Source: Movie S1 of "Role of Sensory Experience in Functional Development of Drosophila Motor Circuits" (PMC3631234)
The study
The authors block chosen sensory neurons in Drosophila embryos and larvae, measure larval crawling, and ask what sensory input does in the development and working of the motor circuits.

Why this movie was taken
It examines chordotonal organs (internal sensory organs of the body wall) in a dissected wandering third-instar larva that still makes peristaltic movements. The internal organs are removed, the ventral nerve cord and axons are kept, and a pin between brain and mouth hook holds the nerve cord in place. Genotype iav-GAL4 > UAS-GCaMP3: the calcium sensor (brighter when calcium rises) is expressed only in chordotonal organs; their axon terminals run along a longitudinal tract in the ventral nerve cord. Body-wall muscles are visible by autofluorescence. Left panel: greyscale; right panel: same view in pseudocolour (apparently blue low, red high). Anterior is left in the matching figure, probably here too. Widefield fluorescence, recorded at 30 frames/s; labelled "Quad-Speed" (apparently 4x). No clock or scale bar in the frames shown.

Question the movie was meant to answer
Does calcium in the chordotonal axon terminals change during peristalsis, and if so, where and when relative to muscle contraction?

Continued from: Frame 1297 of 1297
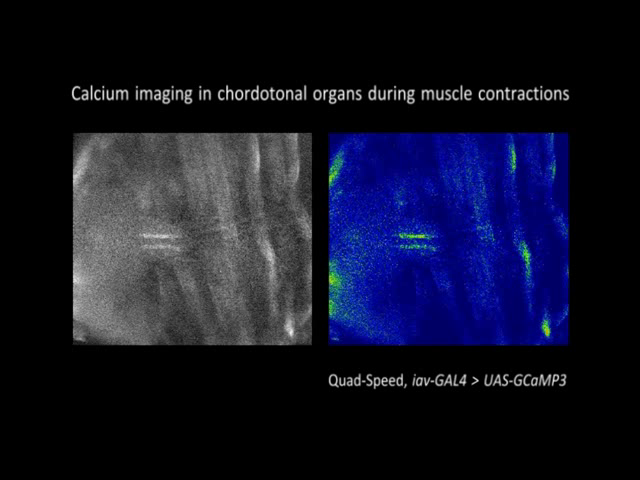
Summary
In this larva, motor circuits drive contraction from segment to segment, and chordotonal neurons return information about the movement to terminals in the nerve cord. Times are real time from the start, assuming quad speed. Eight forward waves enter the visible body wall, at about 4, 25, 40, 73, 91, 105, 131 and 145 s, and each takes two to three seconds to reach the rear of the cord. The first is already under way when the movie starts. In the seven seen from their beginning, terminals in the middle and posterior part of one tract brighten six to nine seconds before the wall folds, while the visible wall is being pulled backward. The peak reaches the anterior end by the time muscle is packed behind the cord, and the anterior signal ends, often abruptly, seconds after that muscle has reopened. Each sensory cycle lasts about 14 to 17 s. The tracts lie at baseline between some cycles, for up to about 17 s, and from about 154 s to the end at 173 s (frame 1297).

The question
Chordotonal terminal calcium does change during peristalsis. It rises with every wave, its peak shifts from posterior to anterior along the tracts in the same direction as the muscle wave, and it falls to the same baseline at rest. Frames 475–637 show this best; 133–247, 253–355, 697–859 and 925–1030 repeat it. The peak moves over about two fifths of the visible tract, while the cord moves far less along its axis, and neuropil beside the tracts shows no such shift.

The answer is partial. The segments that contract first lie out of view, and terminals of many chordotonal neurons overlap between segments (PMC10410283), so shortening and stretch cannot be separated within a segment. The whole field dims at about 139 s, but resting tract contrast is unchanged, so bleaching does not explain the final fall.

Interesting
1. The two tracts respond unequally in a consistent way. One brightens while the wall is being pulled backward; the other joins strongly only about five to six seconds later, when the nearer bands spread backward just before folding, in six successive waves. Sensory drive may differ between sides because the body wall bends or nerves were damaged; tilt is possible. Confidence is high for the lag and low for its cause. Volumetric imaging with a calcium-insensitive red marker, while tracking both body walls, would test this.

2. Calcium stays low while visible segments remain extended (frames 361–475, 865–915 and 1153–1297). Chordotonal neurons may report movement more than sustained length, in line with isolated organs that spike transiently to stretch and to its release (PMC11418168). Anterior terminals also brighten as nearer bands are pulled backward (near frames 178, 778 and 1054), before those bands fold, so stretch may contribute. Confidence is moderate for the first point and low for the second. Controlled stretch-and-hold of one segment, imaging its own terminals, would separate these responses.

3. A posterior signal sometimes reappears as the anterior signal of the previous cycle is ending (near frames 253, 733 and 1021). The motor circuit may start a new wave while anterior segments finish the last, perhaps helped by sensory feedback. Confidence is moderate for the overlap at 733 and 1021, and low for any role of feedback. Imaging motor neurons and chordotonal terminals together, then briefly silencing the sensory neurons, would test it.

